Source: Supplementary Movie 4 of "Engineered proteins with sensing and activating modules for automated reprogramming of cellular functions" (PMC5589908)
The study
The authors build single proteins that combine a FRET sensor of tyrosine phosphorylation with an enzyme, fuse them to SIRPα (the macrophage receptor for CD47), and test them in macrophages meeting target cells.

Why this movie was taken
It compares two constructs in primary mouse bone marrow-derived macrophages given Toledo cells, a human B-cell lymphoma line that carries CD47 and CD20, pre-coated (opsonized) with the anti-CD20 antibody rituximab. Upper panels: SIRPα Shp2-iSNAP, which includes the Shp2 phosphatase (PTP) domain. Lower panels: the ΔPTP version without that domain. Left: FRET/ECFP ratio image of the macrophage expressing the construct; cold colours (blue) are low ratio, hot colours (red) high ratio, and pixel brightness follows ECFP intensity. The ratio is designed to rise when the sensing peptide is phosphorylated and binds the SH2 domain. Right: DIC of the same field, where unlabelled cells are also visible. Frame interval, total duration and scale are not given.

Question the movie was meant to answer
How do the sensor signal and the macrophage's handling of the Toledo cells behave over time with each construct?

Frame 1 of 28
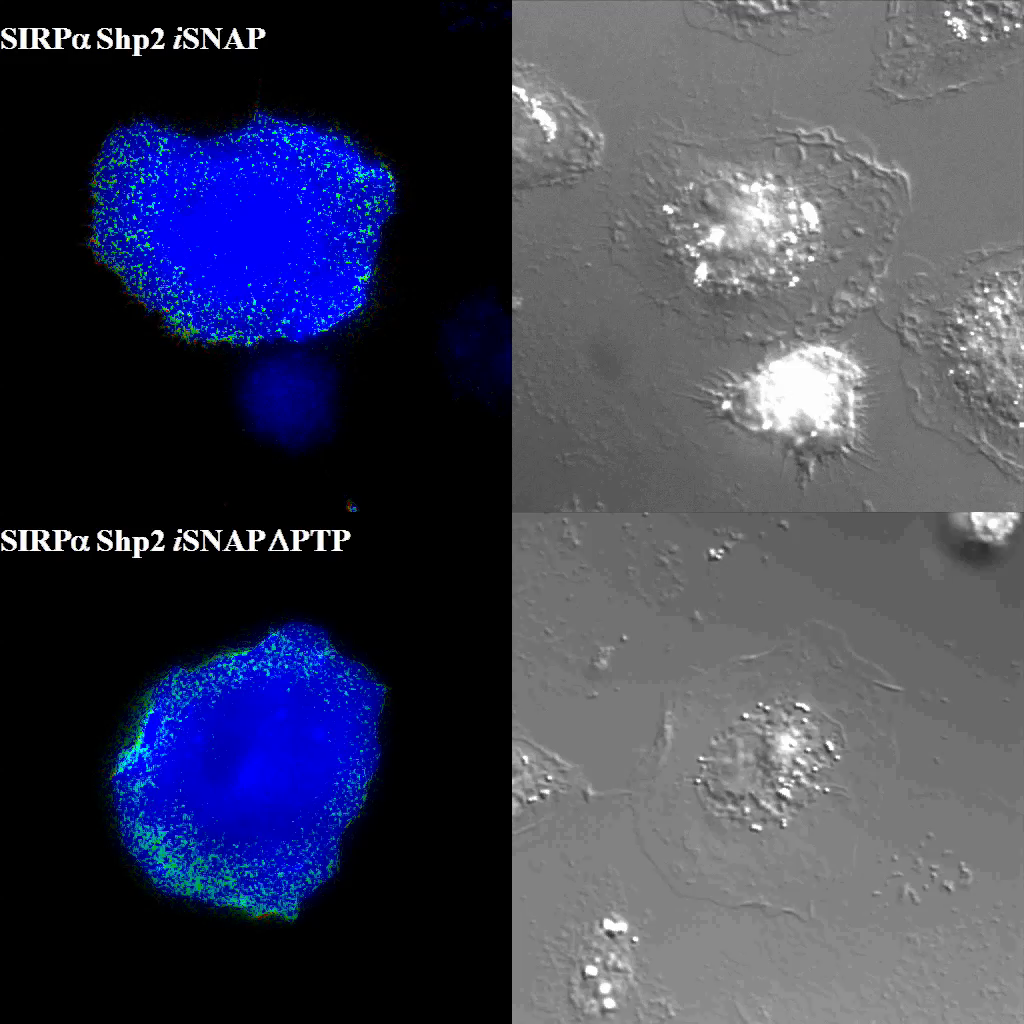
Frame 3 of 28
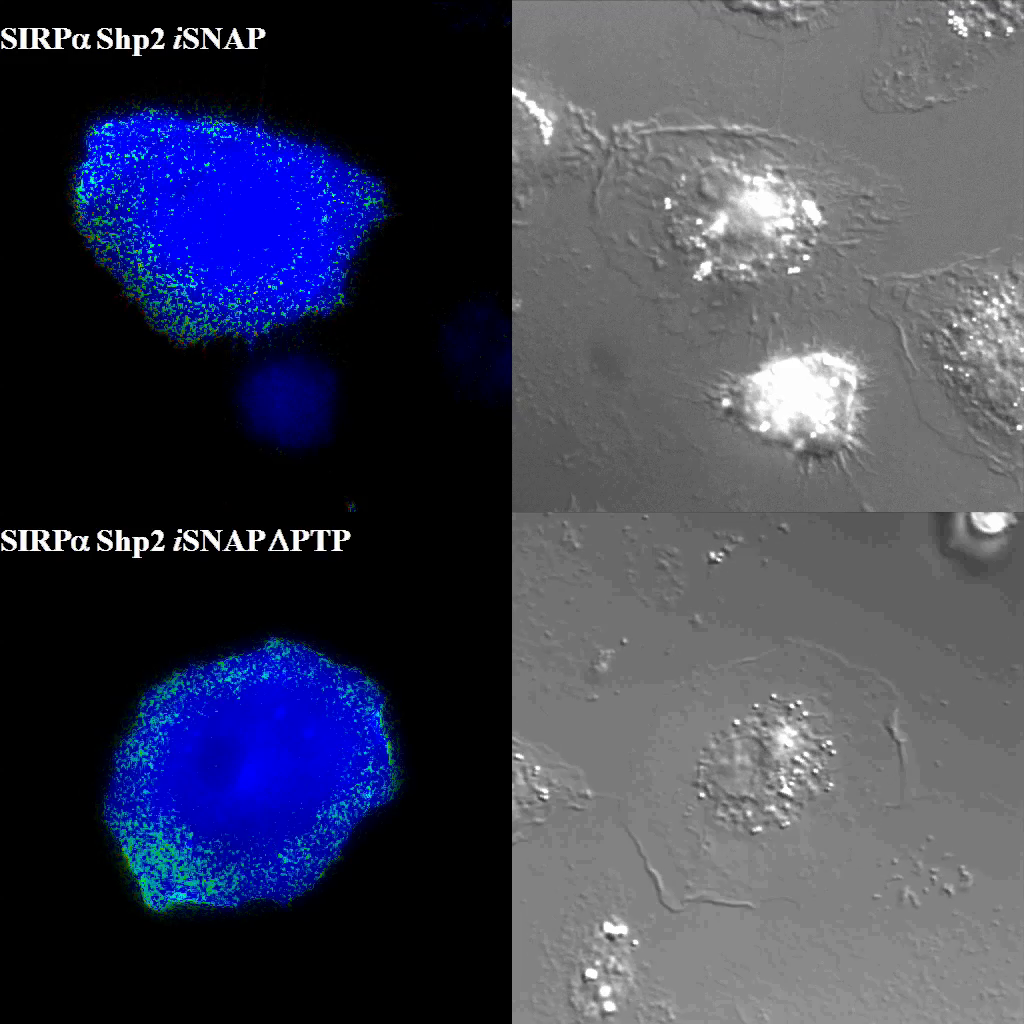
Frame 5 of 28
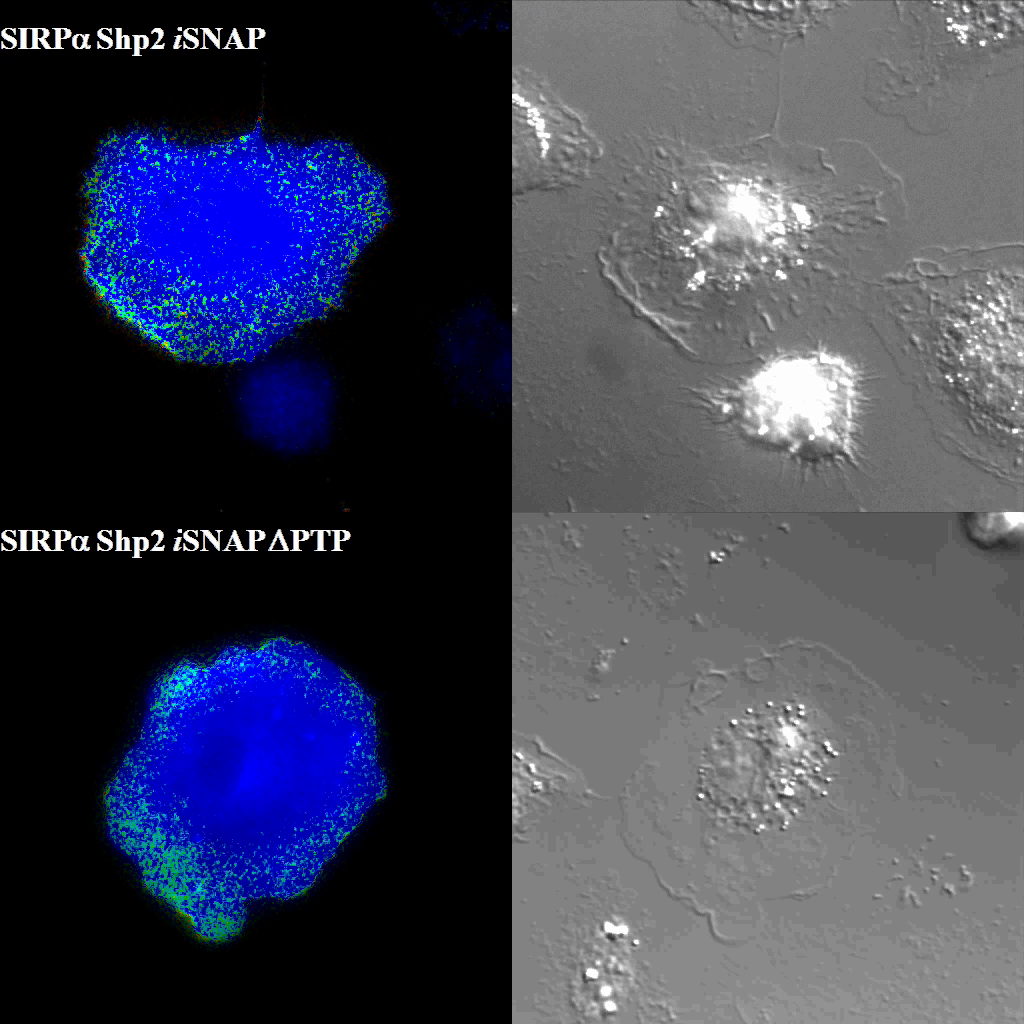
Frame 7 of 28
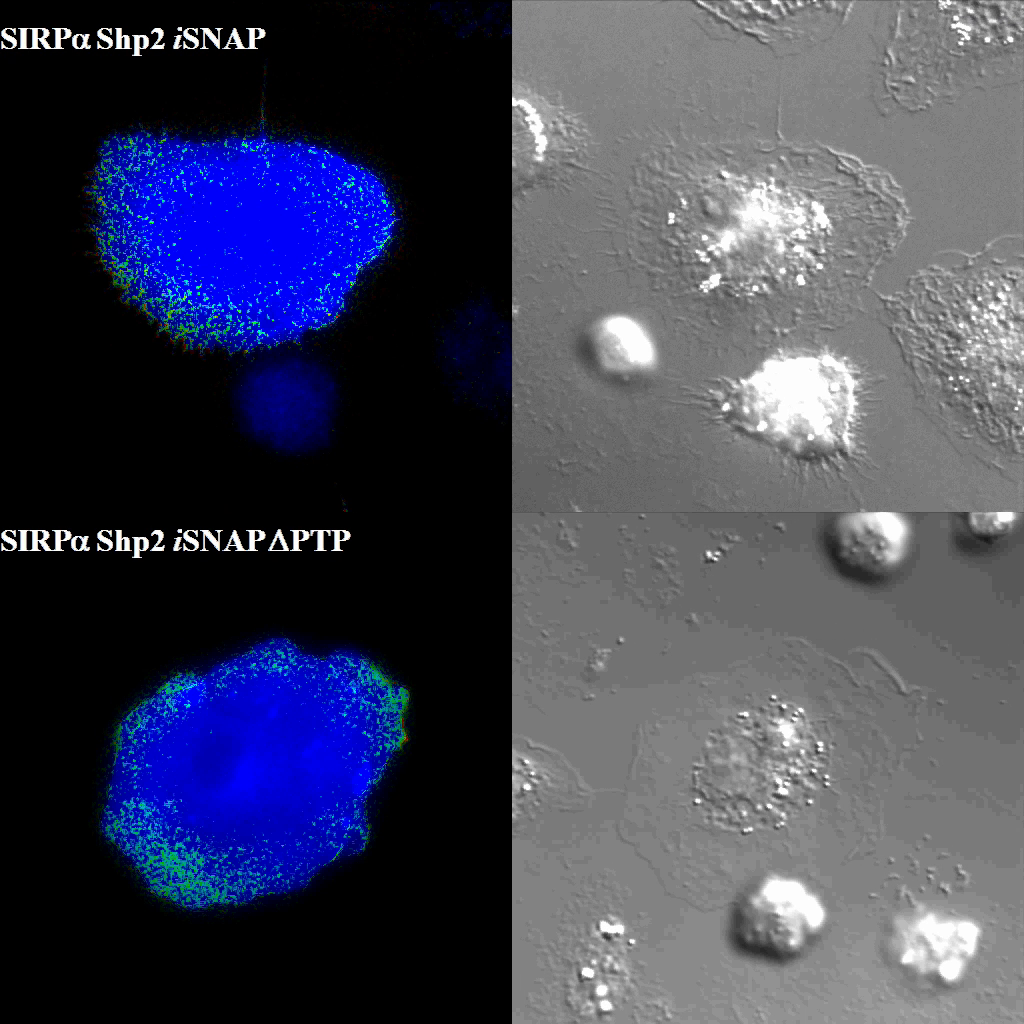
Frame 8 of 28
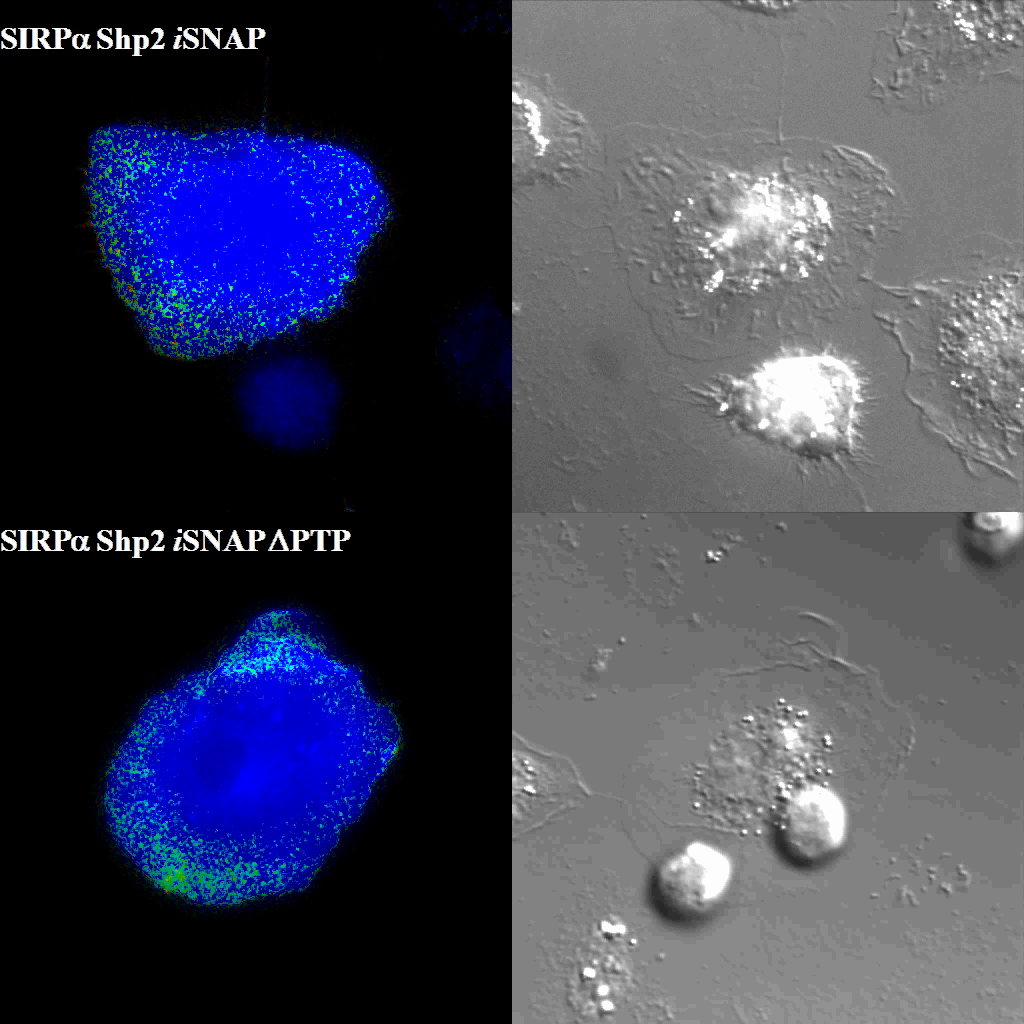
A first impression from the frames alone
Contact strength may follow a polarity that existed before targets arrived. In the frames, one sector of the ΔPTP margin has denser intermediate ratios from frame 1, before any targets are present. The first and most durable strong contact forms in that sector (frames 8-9 onward). The sixth target binds there much later and also becomes strong (frames 22-27). The weakest lasting contact lies on the opposite side. Contact age alone does not explain this, because the sixth contact is the youngest. Inference: a standing zone of higher kinase activity, or of receptor or actin readiness, could prime contacts. Alternatively, the raised background simply adds to the contact signal, or thin lamella with little ECFP biases the ratio. Differences between targets in antibody or CD47 remain possible.

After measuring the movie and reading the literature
Sensor "polarity" before contact is probably an imaging bias
In one macrophage the two strongest late target contacts sit where the sensor ratio was already raised, but all four macrophages measured are raised on that same side of the picture at rest and the link to contact strength vanishes after baseline correction, so an imaging bias is likelier than a cell polarity that primes contacts.

Decisive tests are missing: raw channels, a flat-field image, and many cells, including ones with the dead sensor. What follows rests on one ΔPTP macrophage with six contacts and three comparison macrophages.

Seen: before any target arrives, the ΔPTP cell's lower-left rim is raised in 7 of 7 frames, 0.128 against 0.017-0.026 on the right. Two of six contacts land there, and they are the two strongest late (0.73 and 0.59). The weakest (0.18) is at upper right. Age does not explain the order: a target present from frame 8 stays well weaker than its neighbour. The reader's observation is right.

The meaning given to it is not supported. In 4 of 4 macrophages measured, across three movies, the lower-left rim quadrant is highest, in 39 of 39 sampled frames. Separate cells have little reason to share a picture direction; an imaging bias does. A macrophage with the phosphorylation-dead sensor, before targets, is raised at its left and lower-left margin (1 of 1 resting FF cell shown, by eye). A dead sensor does not report kinase activity. False ratio gradients at thin, dim edges are described in PMC8418531, and I found no shading correction in the Methods passages.

The contact link is also weak. Raw correlation is 0.66-0.77, p = 0.07-0.09; once the blue display floor is modelled, rise above landing-site baseline has rho 0.03. The late contact in the zone ranks fifth of six in rise. Beads in Movie 2 show no link (rho 0.12 after subtraction, 18 peaks), while bead ratio follows sensor gathering, rho 0.83. In the full-length cell the strongest of three contacts was first measured over a low resting ratio.

Against my reading: when only pixels of similar brightness are compared, the direction shifts in Movies 2 and 3, to 187-189° and 150-167°. A second FF cell, with beads on it, is not raised at lower left. Four of six other resting panels look rim-wide. The MEF of Movie 1 is not clearly biased. Excess survives brightness matching in the ΔPTP cell, and its first contact keeps the largest rise, which a bias does not explain.

Untested: which optical or display cause, and why the first contact is strongest. Sensor enrichment and target size did not rank contacts. The paper prints the pattern in Supp Fig 11 without comment. I put imaging bias at about 65% and a real priming zone at about 6-7%.

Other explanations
1. Target, contact-size or receptor-crowding differences set the ranking, and the resting sector is a real but unrelated feature (about 24%). For: Movie 2 bead ratio follows YPet gain, rho 0.83, n = 18 peaks; hot footprint 188 px (C5) to 1,832 px (C1), though footprint partly restates amplitude. Against: in ΔPTP neither ECFP enrichment (rho 0.31, p = 0.54) nor crude DIC size (rho 0.26, p = 0.62) ranks contacts.
2. A real pre-existing zone primes contacts (about 7%). For: 2 of 6 contacts in the zone are the two strongest late; C1 has the largest rise; asymmetry partly survives ECFP matching. Against: C6, also in the zone, ranks fifth of six in rise; no link among beads; in the full-length cell the strongest contact (0.72-0.74) was first measured over low resting ratio (0.034, frame 13), while one over high resting ratio (0.248) reached 0.51 by frame 28, young and so not a fair match.
3. Chance ordering within one cell (about 4%): p = 0.07-0.09 at best with n = 6.

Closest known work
PMC8418531 (opened), nearest: background subtraction and division of weak signals create false ratio gradients near thin cell edges; it corrects shading for each wavelength. Same: raised ratio at a thin, dim margin. Differs: other biosensors, no phagocytic targets, no shared picture direction. Left as new: only the observation that this paper's macrophage ratio images share a lower-left excess, a caution and not biology.
PMC5589908 (source, opened): sustained ΔPTP contact signal, no relation to resting ratio.
PMC5472168 (abstract only): shading skews quantitative imaging.
PMC8175083 (abstract only): tighter ligand clustering raises Fc receptor phosphorylation, relevant to target differences.
Two searches on macrophage polarity and particle binding showed no title or abstract testing this link; a short search, not proof of absence.

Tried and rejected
Came out against priming: censored fit, rho 0.03; Movie 2 beads, baseline against ratio rho 0.32 (p = 0.19), after subtraction 0.12 (p = 0.63), against lower-left position -0.14 (p = 0.58), n = 18 peaks, a few perhaps ruffles; the same measurement finds YPet gain, so it is not blind. Full-length cell contacts do not follow baseline.
Came out against my reading: annulus subtraction keeps rho 0.66; excess remains at moderate matched ECFP, 0.14 against 0.04-0.07; narrow-band directions in Movies 2 and 3 shift; ECFP is not dimmer at lower left in Movie 2 (bright direction 324°); Fig 2b FF is not lower-left; Movie 1 MEF raw gradient small and elsewhere, adjusted 255-281°.
My first draft said nearly every macrophage in the paper shares the bias; withdrawn.
Cannot be run: raw channels, flat-field, FF pixel data, baseline regression over many cells.

